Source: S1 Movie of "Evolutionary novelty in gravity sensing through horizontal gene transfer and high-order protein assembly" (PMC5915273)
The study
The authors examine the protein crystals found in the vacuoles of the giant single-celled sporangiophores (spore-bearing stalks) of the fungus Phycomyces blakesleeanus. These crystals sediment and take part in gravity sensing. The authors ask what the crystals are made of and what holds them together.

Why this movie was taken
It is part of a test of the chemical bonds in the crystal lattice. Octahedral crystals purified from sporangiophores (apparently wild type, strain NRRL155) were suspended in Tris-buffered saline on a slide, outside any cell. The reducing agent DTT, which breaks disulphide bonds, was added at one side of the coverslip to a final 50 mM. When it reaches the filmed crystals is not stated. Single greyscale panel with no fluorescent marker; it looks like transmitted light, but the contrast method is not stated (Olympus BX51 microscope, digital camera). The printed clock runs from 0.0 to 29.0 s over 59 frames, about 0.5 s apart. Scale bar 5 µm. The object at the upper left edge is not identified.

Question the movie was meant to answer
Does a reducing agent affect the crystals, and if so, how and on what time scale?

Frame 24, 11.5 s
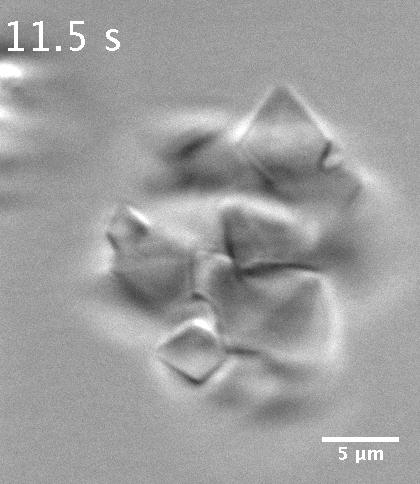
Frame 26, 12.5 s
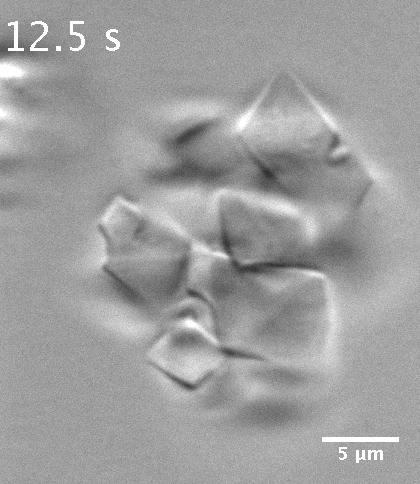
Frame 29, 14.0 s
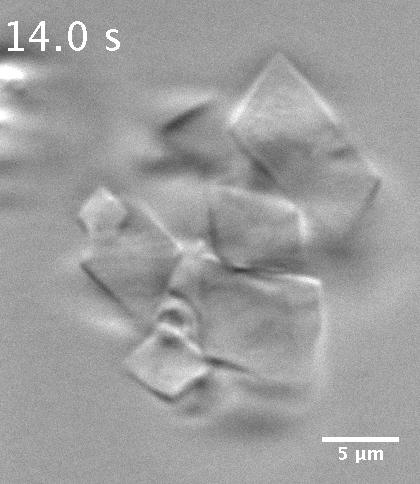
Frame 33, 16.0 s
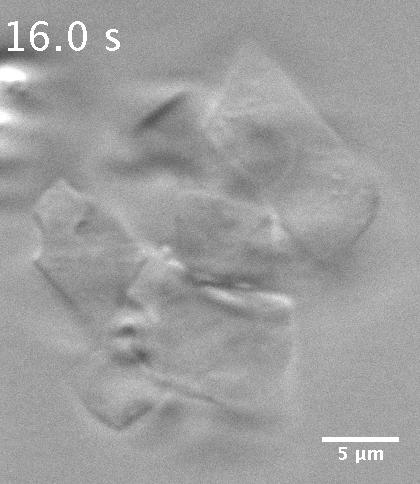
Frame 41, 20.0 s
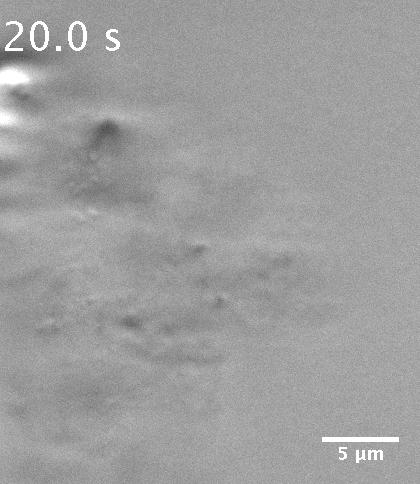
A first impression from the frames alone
Crystals behave like a swelling gel: near shape-preserving expansion to about twice the edge length before visible form is lost. Seen: from about 10.5 s the crystals grow while edges and corners stay recognisable. The top crystal's upper edge reaches about 16 µm by 18 s, from about 8 µm at the start, still straight and almost matched to the buffer. There is no shrinking by surface erosion and no break-up into angular pieces. Established: an ordinary protein crystal whose contacts are lost from outside would usually shrink or crack. Inference: part of the network survives while another part is cut. Two classes of link may exist, for example disulphides that limit spacing and non-covalent or less accessible contacts that transmit the stretch. This could reveal a solvent-swollen state between crystal and solution, which the yes/no dissolution question does not ask about.

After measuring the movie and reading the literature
Fungal gravity crystals swell before they vanish
When the sulphur bonds are cut with DTT, all six crystals measured in one cluster grew, by about 1.2 to 1.6 times in length over 15 seconds, with recognisable edges but unequal stretch, and then faded; the paper already says that they swell and disintegrate.

Phycomyces senses gravity with octahedral crystals of the protein OCTIN. This movie shows one cluster of purified crystals reached by DTT, which breaks disulphide bonds. The first reader saw them expand like a gel to about twice their edge length, almost keeping shape.

The tests that would settle the mechanism are missing: a buffer-only flow, z-resolved imaging, diffraction and DTT wash-out. The movie alone therefore shows enlargement, not its cause.

Two parts of the claim fail as general statements. Between 0 and 15 s, linear growth in the six crystals registered is 1.16 to 1.64 (geometric mean), and only 1.14 to 1.47 from 10.5 s. Stretch is unequal: the left crystal grows 1.41 one way and 1.03 the other, and the triangle 1.38 and 0.94. The doubling belongs to one edge of one crystal, 7.8 to 15.7 µm by 18 s, whose neighbouring edge grows 1.57 times. A notch on that edge shifts unevenly and vanishes, so it may span two crystals. Registration gives less growth for this crystal than corner distances do. Focus also changes, and tilt or flattening may contribute.

What remains is real. Six of six crystals enlarge, while the object at the left edge measures 0.97. The method recovered a synthetic 1.34-fold dilation in four outlines and a null in one. The long edge stays straight to about 1.3 pixels while nearly invisible. Its corner rounds from about 17 s, and material is then lost.

Fading goes with growth, with a contrast exponent between -1.8 and -3.4. Dilution at constant mass would give about -3 under an unverified optical assumption, so retained mass is compatible but not shown.

The SDS movie also shows swelling. On one crystal a pale angular outline travels about 10 µm around a shrinking dark core. The full pattern was not resolved on the other lines tested, so a difference between reagents is a lead only.

The source paper already states the main point: 'rapid swelling and disintegration' with DTT, and crystals that 'also swell and dissolve' in SDS. Fig 3C shows the growth. It concludes from gels and centrifugation that disulphide-bonded p55 sub-assemblies are joined by non-covalent contacts, so the reader's two classes of link are largely the authors' own. Figs 1 and 4 add no swelling data.

Swelling before erosion is known in synthetic disulphide microgels (PMC10606370), whereas disulphide-linked nudivirus crystals survive 10 mM DTT for 24 h (PMC10345106).

Conclusion: true swelling, overstated in size and shape preservation, already in the source. New here are only the numbers.

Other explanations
1. Tilt, flattening or focus change as main cause, about 12%; as a contributor, likely. For: unequal stretch, top edge falls 8.2 -> 7.0 µm by 7 s before rising, visible focus change. Against: 6 of 6 crystals enlarge, edge object 0.97.
2. For the doubled edge only, two crystals overlapping or merging, about 40%: the notch shifts unevenly and vanishes by about 14.5 s. It does not explain growth in the other five crystals.
3. Flow, osmotic or pH effect of the added solution as the cause instead of disulphide reduction, about 10%: leftward drift, no buffer-only movie. Against: DTT centrifugation and gel data.
4. Surface erosion before 17 s, under 5%: outlines expand rather than recede. Loss is evident later.

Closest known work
Nearest: PMC5915273 (source, opened): the same movie, with swelling and two kinds of bond stated. Left as new: only numbers (1.2-1.6x, unequal) and facet persistence.
PMC10606370 (opened, passages): disulphide-crosslinked synthetic microgels in glutathione show a lag, swelling by partial de-crosslinking, and overlapping erosion. Same sequence; differs in being an amorphous synthetic sphere.
PMC10345106 (opened, passages): nudivirus polyhedra with intermolecular disulphides still diffract after 24 h in 10 mM DTT and dissolve in 10% SDS. Differs: that lattice resists DTT.
PMC9213883 (opened, passages): engineered-disulphide lysozyme crystals keep shape where uncrosslinked ones dissolve; no DTT swelling in the passages read.
Polymer-infused protein crystals that expand with facets are recalled from memory only; two searches did not find them.

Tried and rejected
'About twice' and 'near shape-preserving' rejected as general statements: geometric-mean growth 1.16-1.64 in 6 crystals, with unequal axes. Corner tracking of the diamond and left crystal slid along edges after about 11.5-15.5 s and is not used. Affine registration of the top crystal after frame 34 is unreliable. Mass conservation is undecided. The SDS core-and-shell pattern did not extend to the further lines tested. DTT kymographs on fixed lines are confounded by drift, so the absence of a core under DTT rests on looking at frames. Gain-2 view saturated. Searches on Bt crystals, polyhedra, forisomes, cross-linked and polymer-infused crystals gave no direct match and the search allowance ran out.

